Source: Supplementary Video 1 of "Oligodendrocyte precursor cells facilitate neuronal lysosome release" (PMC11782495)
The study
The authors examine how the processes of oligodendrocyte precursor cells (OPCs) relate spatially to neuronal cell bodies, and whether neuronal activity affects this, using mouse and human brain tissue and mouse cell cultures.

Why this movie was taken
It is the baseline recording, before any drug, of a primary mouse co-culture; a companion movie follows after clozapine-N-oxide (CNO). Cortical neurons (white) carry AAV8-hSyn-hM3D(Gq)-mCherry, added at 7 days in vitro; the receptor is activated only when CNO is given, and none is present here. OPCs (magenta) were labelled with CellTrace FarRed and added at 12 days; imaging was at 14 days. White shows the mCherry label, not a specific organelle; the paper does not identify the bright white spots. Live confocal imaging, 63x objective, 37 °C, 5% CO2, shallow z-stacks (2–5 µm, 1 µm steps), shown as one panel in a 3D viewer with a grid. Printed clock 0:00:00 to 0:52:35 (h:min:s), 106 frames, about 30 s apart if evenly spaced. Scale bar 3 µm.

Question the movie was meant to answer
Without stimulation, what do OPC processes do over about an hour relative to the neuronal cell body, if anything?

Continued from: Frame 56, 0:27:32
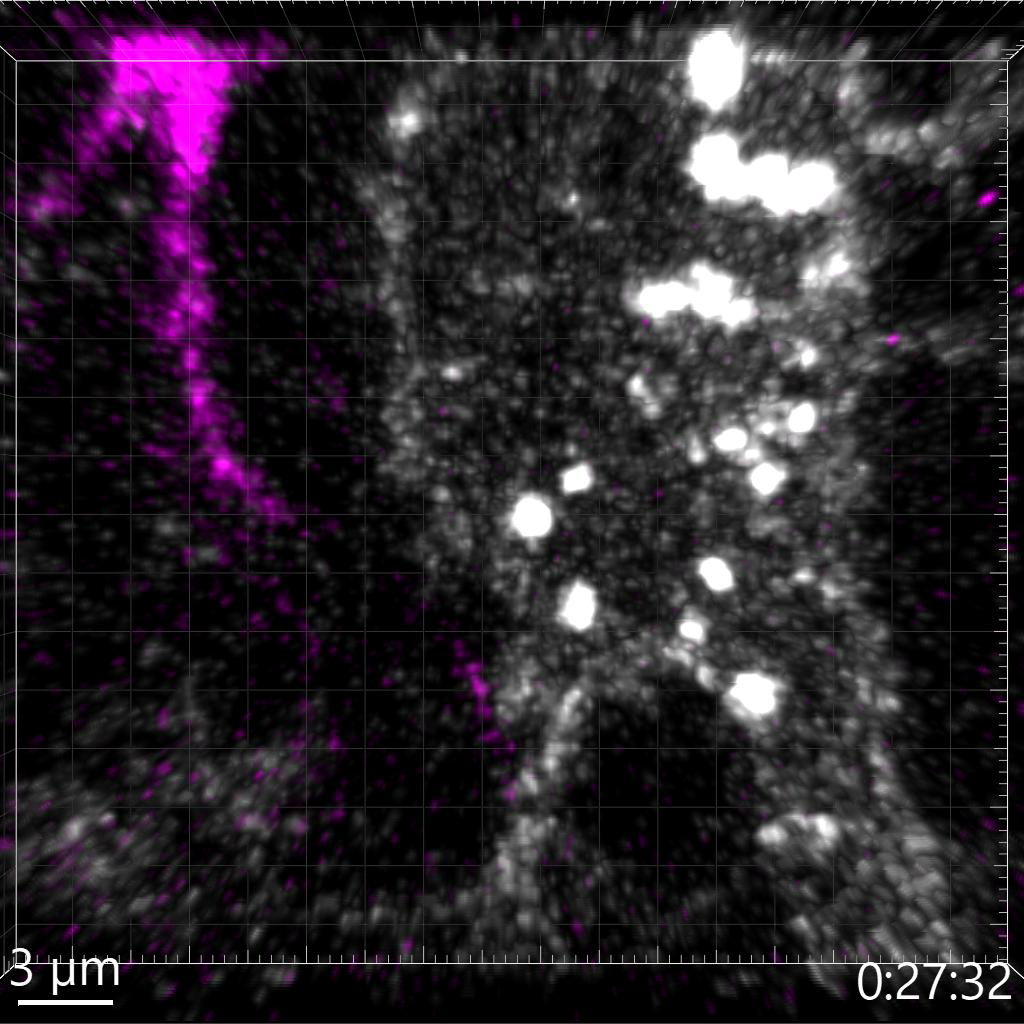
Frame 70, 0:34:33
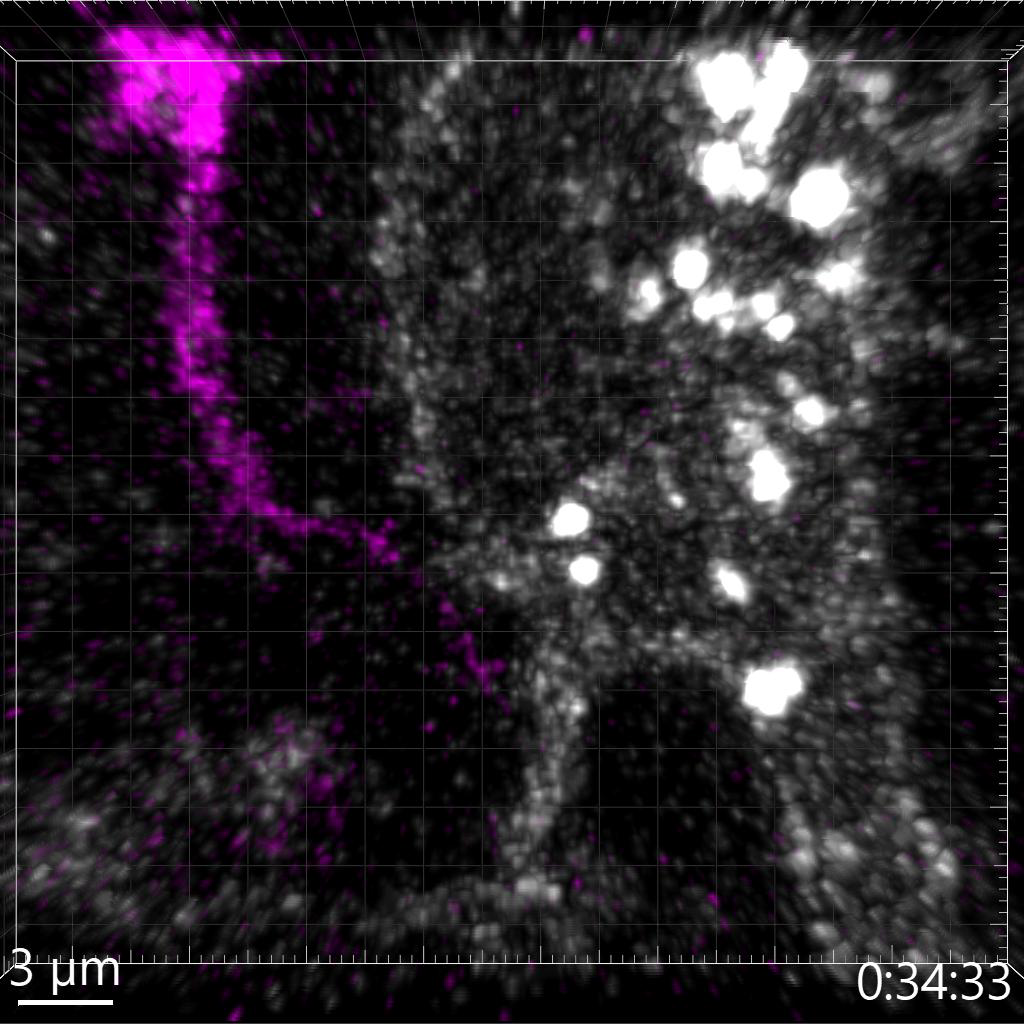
The OPC regains a visible, continuous process along the neuron. The link from the bend to the distal filament strengthens by 30:02 and is traceable by 31:03, and CellTrace along it is brighter at 32:02–33:33. Its return on the expected path argues that the process was never severed. Refilling with dye-bearing cytoplasm or a return into the stack would explain this better than regrowth. The link now passes about 1–1.5 µm from the soma's lower flank, but its far end no longer reaches as far along the nearer neurite: after 31:03 it lies some 2–3 µm back, through partial retraction or fading. The OPC thus stays nearby while its fine tip varies; contact remains unproven. The side branch away from the neuron fades as the link returns, leaving only a stub by about 32:00, through retraction, emptying or loss of focus.

In the neuron, a compact mCherry cluster loosens into a row of bodies by 32:02. The body near the same neurite edges toward its base, then moves about 2.5 µm back into the soma after 31:03, while the fork body stays parked, consistent with reversible vesicle transport.

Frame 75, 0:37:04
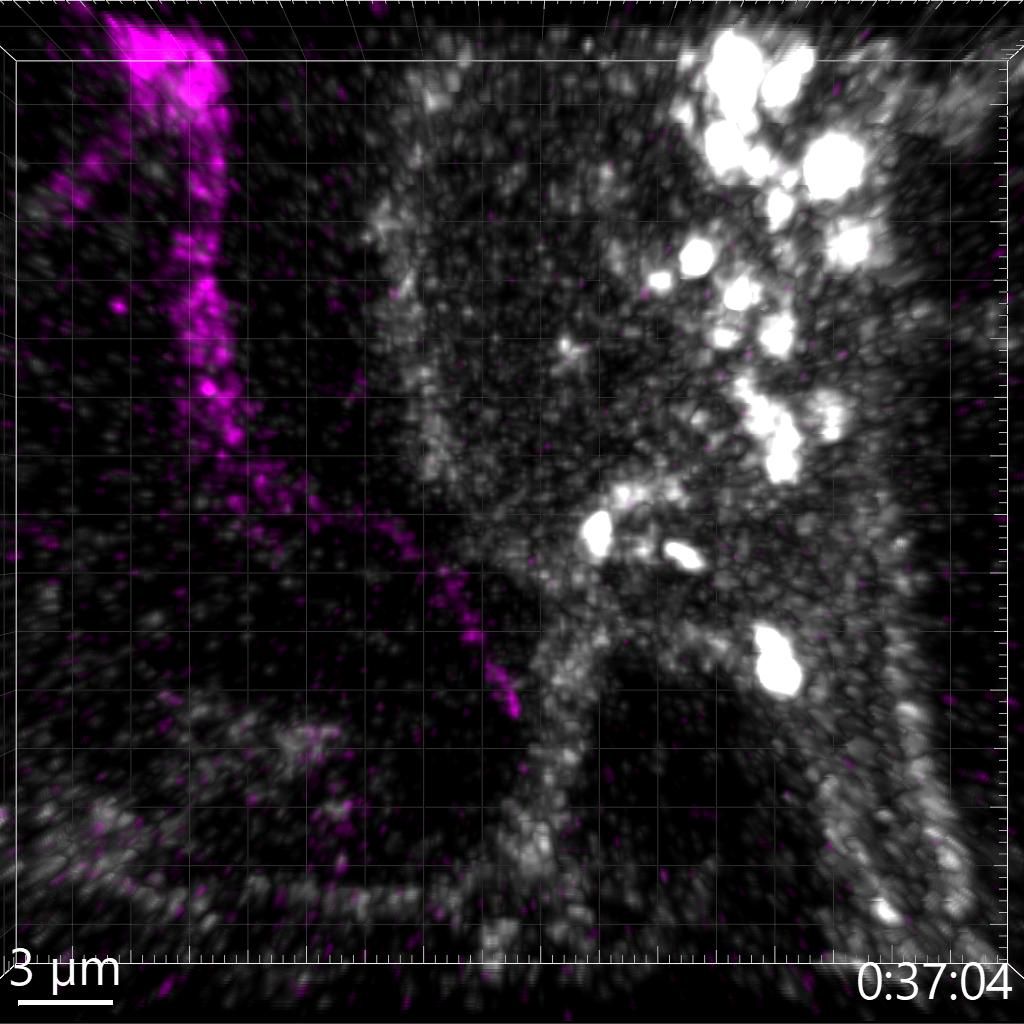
The OPC now holds a steady process beside the neuron. CellTrace fills the link from the bend to the distal filament as one continuous strand by 35:03, and the strand stays traceable to 37:04, supporting refilling or return to focus of an intact process. Its tip fluctuates by about 1 µm with little net advance, ending within roughly 1 µm of the nearer neurite's base without visible overlap.

Meanwhile, the OPC's swelling narrows, and the side branch pointing away from the neuron reappears by 36:33, about 3–4 µm long. It arises from the same side of the swelling as the branch seen from about 24:00 to 31:00, so an existing process refilling with dye or returning to the stack is likelier than a new one, although regrowth is possible. Like the distal filament, this branch fades and returns in place.

In the neuron, one mCherry body apparently moves about 2.5 µm toward the nearer neurite's base between 36:03 and 36:33, then partly returns. Two others draw together in the soma, consistent with vesicle transport, though fusion is not resolved.

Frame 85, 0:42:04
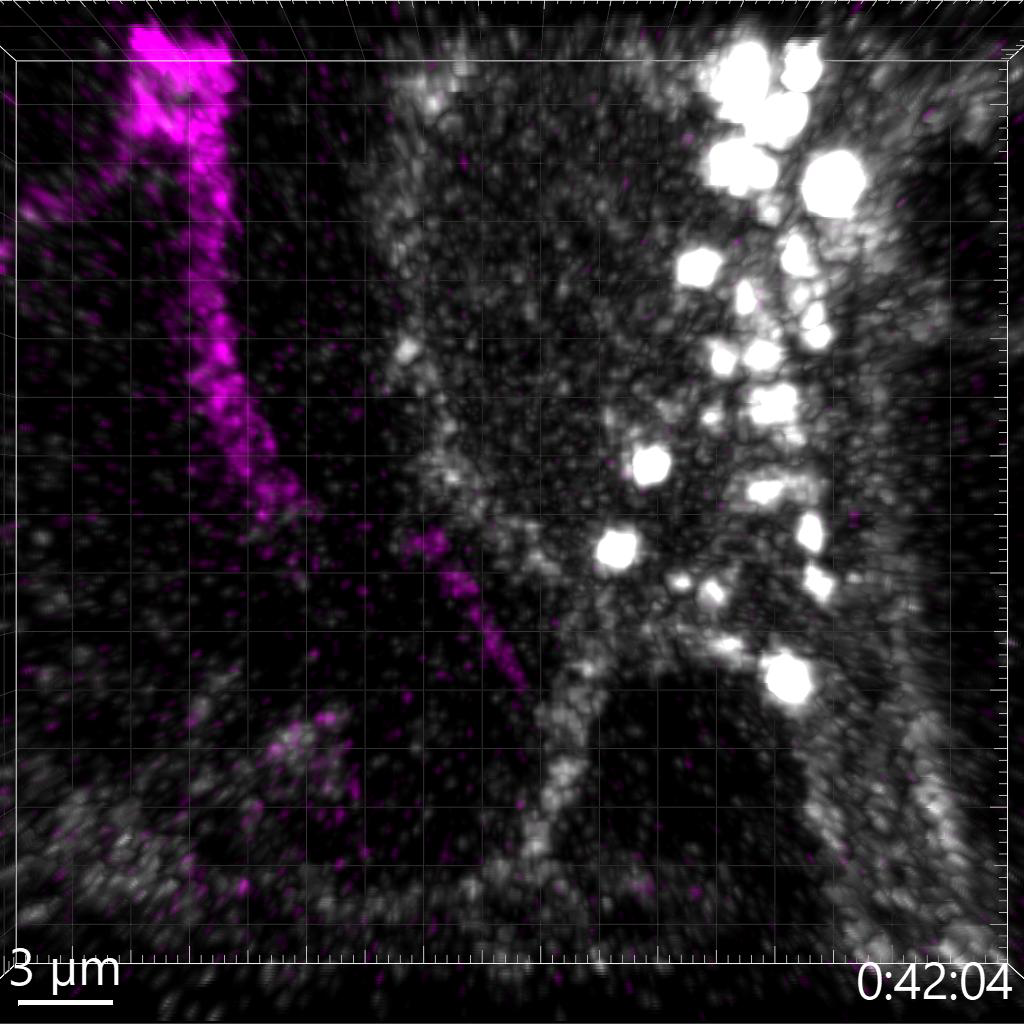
The OPC holds its ground: its distal filament stays on the same path and ends within about 1 µm of the nearer neurite's base, never visibly crossing it. The CellTrace-filled link to the bend weakens again, thinning from 38:34, faintly traceable at 40:34 and leaving a gap of about 3 µm by 42:04. Because the distal piece stays aligned, an intact but very thin or out-of-focus link remains likelier than severing.

The side process pointing away from the neuron strengthens after its return at 36:33, reaching the field's edge from about 39:30 and shining brightest near 41:00. It fills while the link toward the neuron dims, the reverse of 30:00–32:00, so the two may share a limited supply of dye-bearing cytoplasm or lie at different depths as focus drifts. The OPC thus keeps several directions open without stimulation.

In the neuron, mCherry bodies loosen from a compact cluster into a column reaching toward the farther neurite by 42:04, some apparently moving 2–3 µm in the last minute, while the fork body stays parked. Two bodies near the nearer neurite's base repeatedly touch and separate, suggesting transient encounters rather than lasting fusion.

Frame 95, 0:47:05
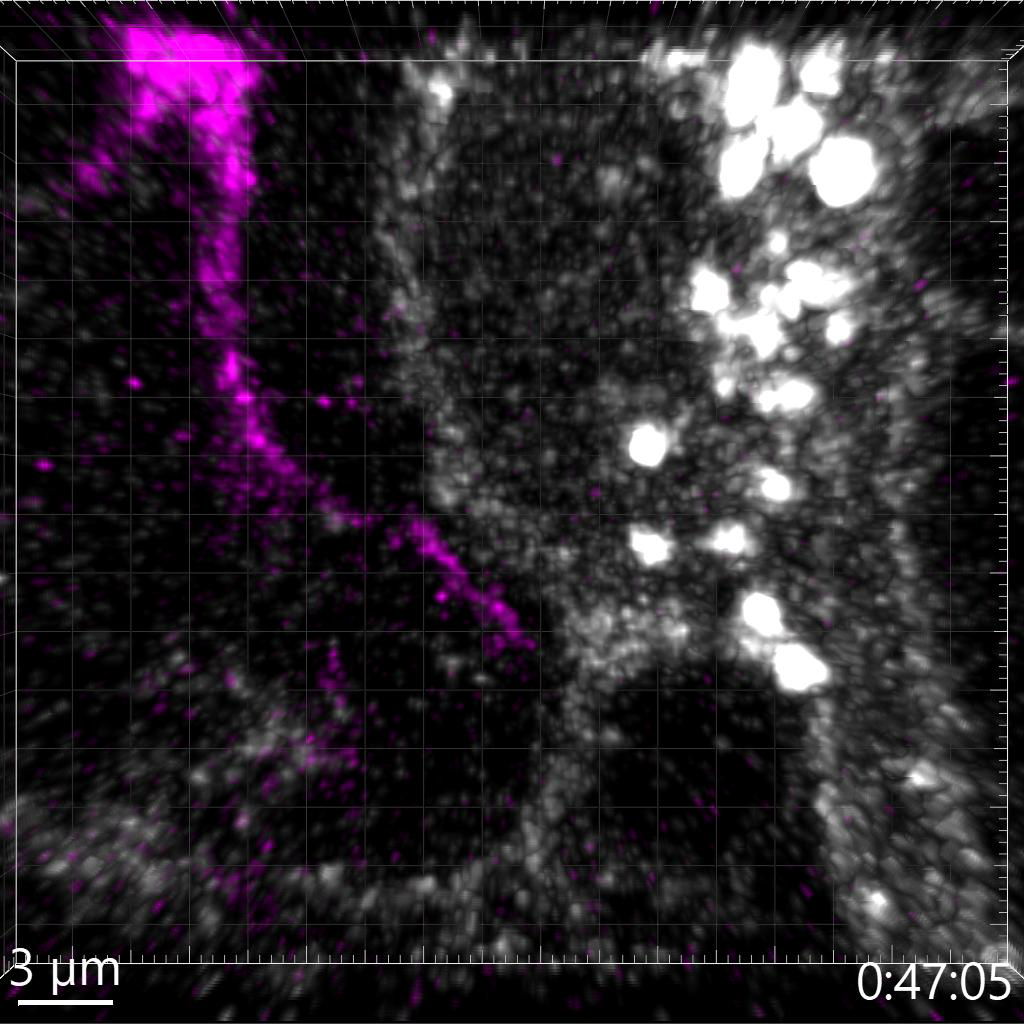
The OPC restores its visible link beside the neuron: the CellTrace gap at the bend persists through 44:34, then a thin strand bridges it by 45:35 and remains traceable at 47:05. It again rejoins the same aligned filament, supporting refilling or refocusing of an intact process over severing and regrowth. The link passes within about 1 µm of the soma's lower flank in projection, while the tip, despite brightening, ends about 1 µm farther back and does not cross the nearer neurite. Proximity is therefore maintained without demonstrated contact.

The side process still reaches the field's edge at 43:34 but is about 2 µm shorter by 47:05, through partial retraction or loss of focus. The broader swelling could have taken up its cytoplasm, though this is a guess.

In the neuron, the mCherry column still reaches toward the farther neurite at 43:34, then draws back by about 1 µm from 44:04 on. Near the nearer neurite, one body becomes a row by 44:34, then a pair that separates by 47:05, through fission or parting neighbours. Another settles beside the parked fork body, consistent with continuing vesicle traffic.

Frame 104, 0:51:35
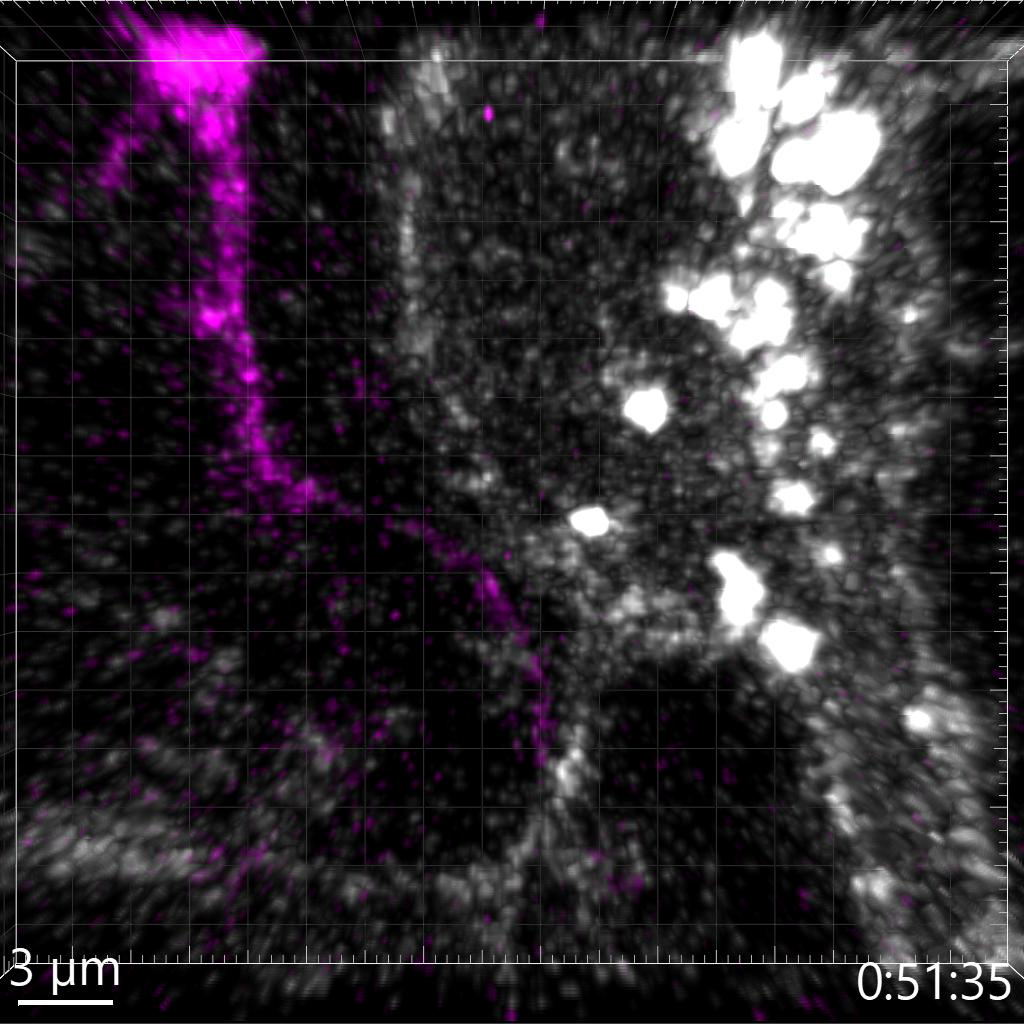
The OPC draws its tip back, then advances again along the nearer neurite, late and quickly. The tip shortens by about 2 µm between 47:05 and 49:05 while the rest of the filament and its link stay bright, so genuine retraction is likelier here than dye loss. After 50:05 it extends about 5 µm by 51:35, roughly 3 µm/min, while parked mCherry bodies move well under 1 µm. The extended stretch bends to run beside the neurite, coming within about 1 µm in projection without clearly crossing it.

The pace resembles the burst before 18:02, but this time no gap opens behind the tip: the CellTrace-filled link stays traceable, though dimmer by 51:35. That favours a thin, probably actin-driven protrusion along a favoured route, although refocusing of an existing filament is not excluded. The process away from the neuron fades around 48:05–49:05 and returns by 51:05, suggesting that part of its earlier shortening was focus. Spontaneous probing therefore continues; adhesion remains unproven.

In the neuron, one mCherry body shifts about 1 µm toward this neurite's base after 51:05, consistent with ongoing vesicle traffic, with no evidence that it follows the OPC's approach.

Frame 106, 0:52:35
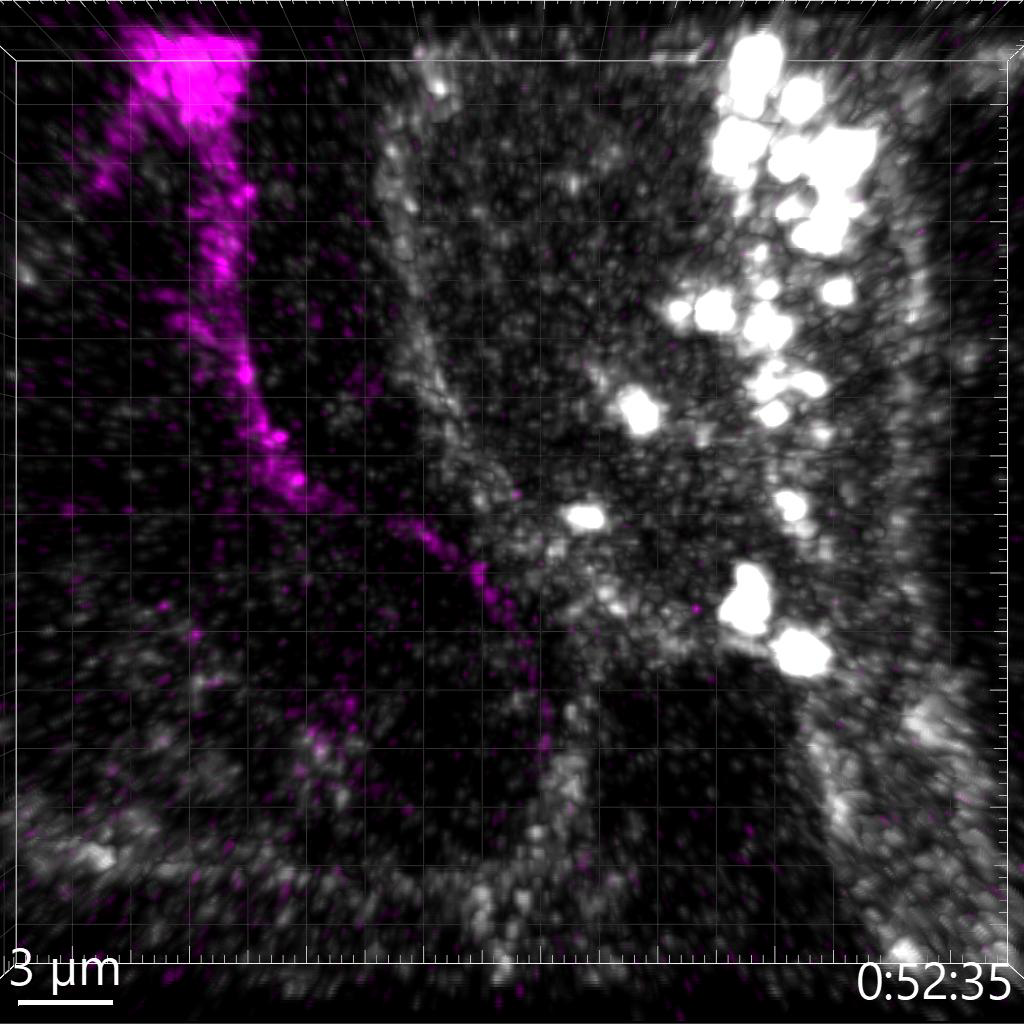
The OPC holds its new reach along the nearer neurite rather than extending further. Its distal tip stays within about 0.5 µm of its 51:35 position, so the late advance was not a one-frame flicker. The filament's CellTrace thins to faint specks by 52:35, and a gap of about 1–1.5 µm opens beyond the bend, although the strand was nearly continuous at 52:05. The soma's outline sharpens meanwhile, so a focus change could contribute, as could uneven dye filling of a very thin filament. The side process away from the neuron remains.

In the neuron, mCherry bodies loosen slightly within their column, while those near the nearer neurite and at the fork shift only about 0.5 µm or less, consistent with local vesicle jostling.

Over this baseline hour, the unstimulated OPC repeatedly extended and faded along one favoured route, ending closer to the neuron than it began, with no stable contact demonstrated. One OPC process cannot show whether neuronal activity guides this.

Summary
A CellTrace-filled OPC process explores beside an hM3D(Gq)-mCherry neuron without CNO, and it keeps probing throughout. Its thicker proximal shaft persists from 0:00 to 52:35, while its fine distal filament comes and goes. The filament lengthens by about 4 µm from about 3:30 to 6:30, is barely visible at 13:01, then reaches quickly forward after 16:31 and overlaps the nearer neurite in projection by about 21:00–22:02. As it does so, a gap opens behind it, from about 2 µm at 18:02 to 8 µm by 20:32. The overlap disappears by 22:32. A distal piece remains at 27:32, a continuous link is traceable by 31:03, and the link thins from 38:34, with a gap at 42:04, before returning by 45:35. The tip draws back to 49:05, then makes a last reach of about 5 µm by 51:35 that is held at 52:35, though dimly. A side branch pointing away from the neuron is clear from about 24:00 to 31:00, fades, and returns at 36:33. Cultured OPCs are known to extend and retract processes and thin filopodia spontaneously [PMC9151716]. A stable, probably microtubule-supported shaft carrying an actin-driven tip fits, but dye filling and focus also alter the visible length. The neuron's mCherry bodies move, cluster and disperse like vesicles, though their identity is not established. Neuronal activity was not recorded.

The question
Partly. Without stimulation, this OPC process stays near the neuron and extends and fades intermittently, without turning onto the soma. It ends short of the soma at 0:00, loses most visible distal signal at 13:01, overlaps the nearer neurite around 21:00–22:02, and lies beside that neurite's base at 42:04 and 52:35. The link passes roughly 1 µm from the soma's lower flank at 47:05, but no lasting contact is demonstrated. Beneath this, the thick shaft draws slowly nearer the soma's flank, the gap falling from about 7.2 to 5.5 µm, mostly between about 15:00 and 35:00. Baseline position is therefore not fixed, and a similar shift after CNO would not by itself show recruitment. The OPC and neuron both drift, and the shallow stack leaves depth unresolved. One pair cannot establish typical baseline behaviour or the influence of activity.

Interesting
First, the distal filament (13:01), its link to the shaft (27:32, 42:04) and the side branch (about 32:00–36:00) each disappear and return along nearly the same route. Ultrathin processes may persist and refill with dye-bearing cytoplasm, or a substrate track may guide regrowth. Recurrence is fairly certain; the cause is not. A membrane label, an F-actin reporter and deeper stacks could separate these.

Second, the filament runs toward and alongside a neurite's base instead of turning onto the soma. It may favour a neurite or local adhesion site, possibly an axon initial segment. The geometry is moderately clear, but preference is speculative from one example. Ankyrin-G and MAP2 staining, with path comparisons across many pairs, would test it.

Third, a large mCherry body stays at the neurite fork from about 9:31 onward, apart from shared drift, while others move micrometres. It could be a tethered lysosome or a local degradative hub. Parking is fairly clear; identity is unknown, and in the same study's LysoTracker recording only a minority of bright mCherry bodies carry strong LysoTracker, so a non-acidic compartment or an aggregate is also possible. LAMP1, a pH-sensitive reporter and microtubule disruption would help.

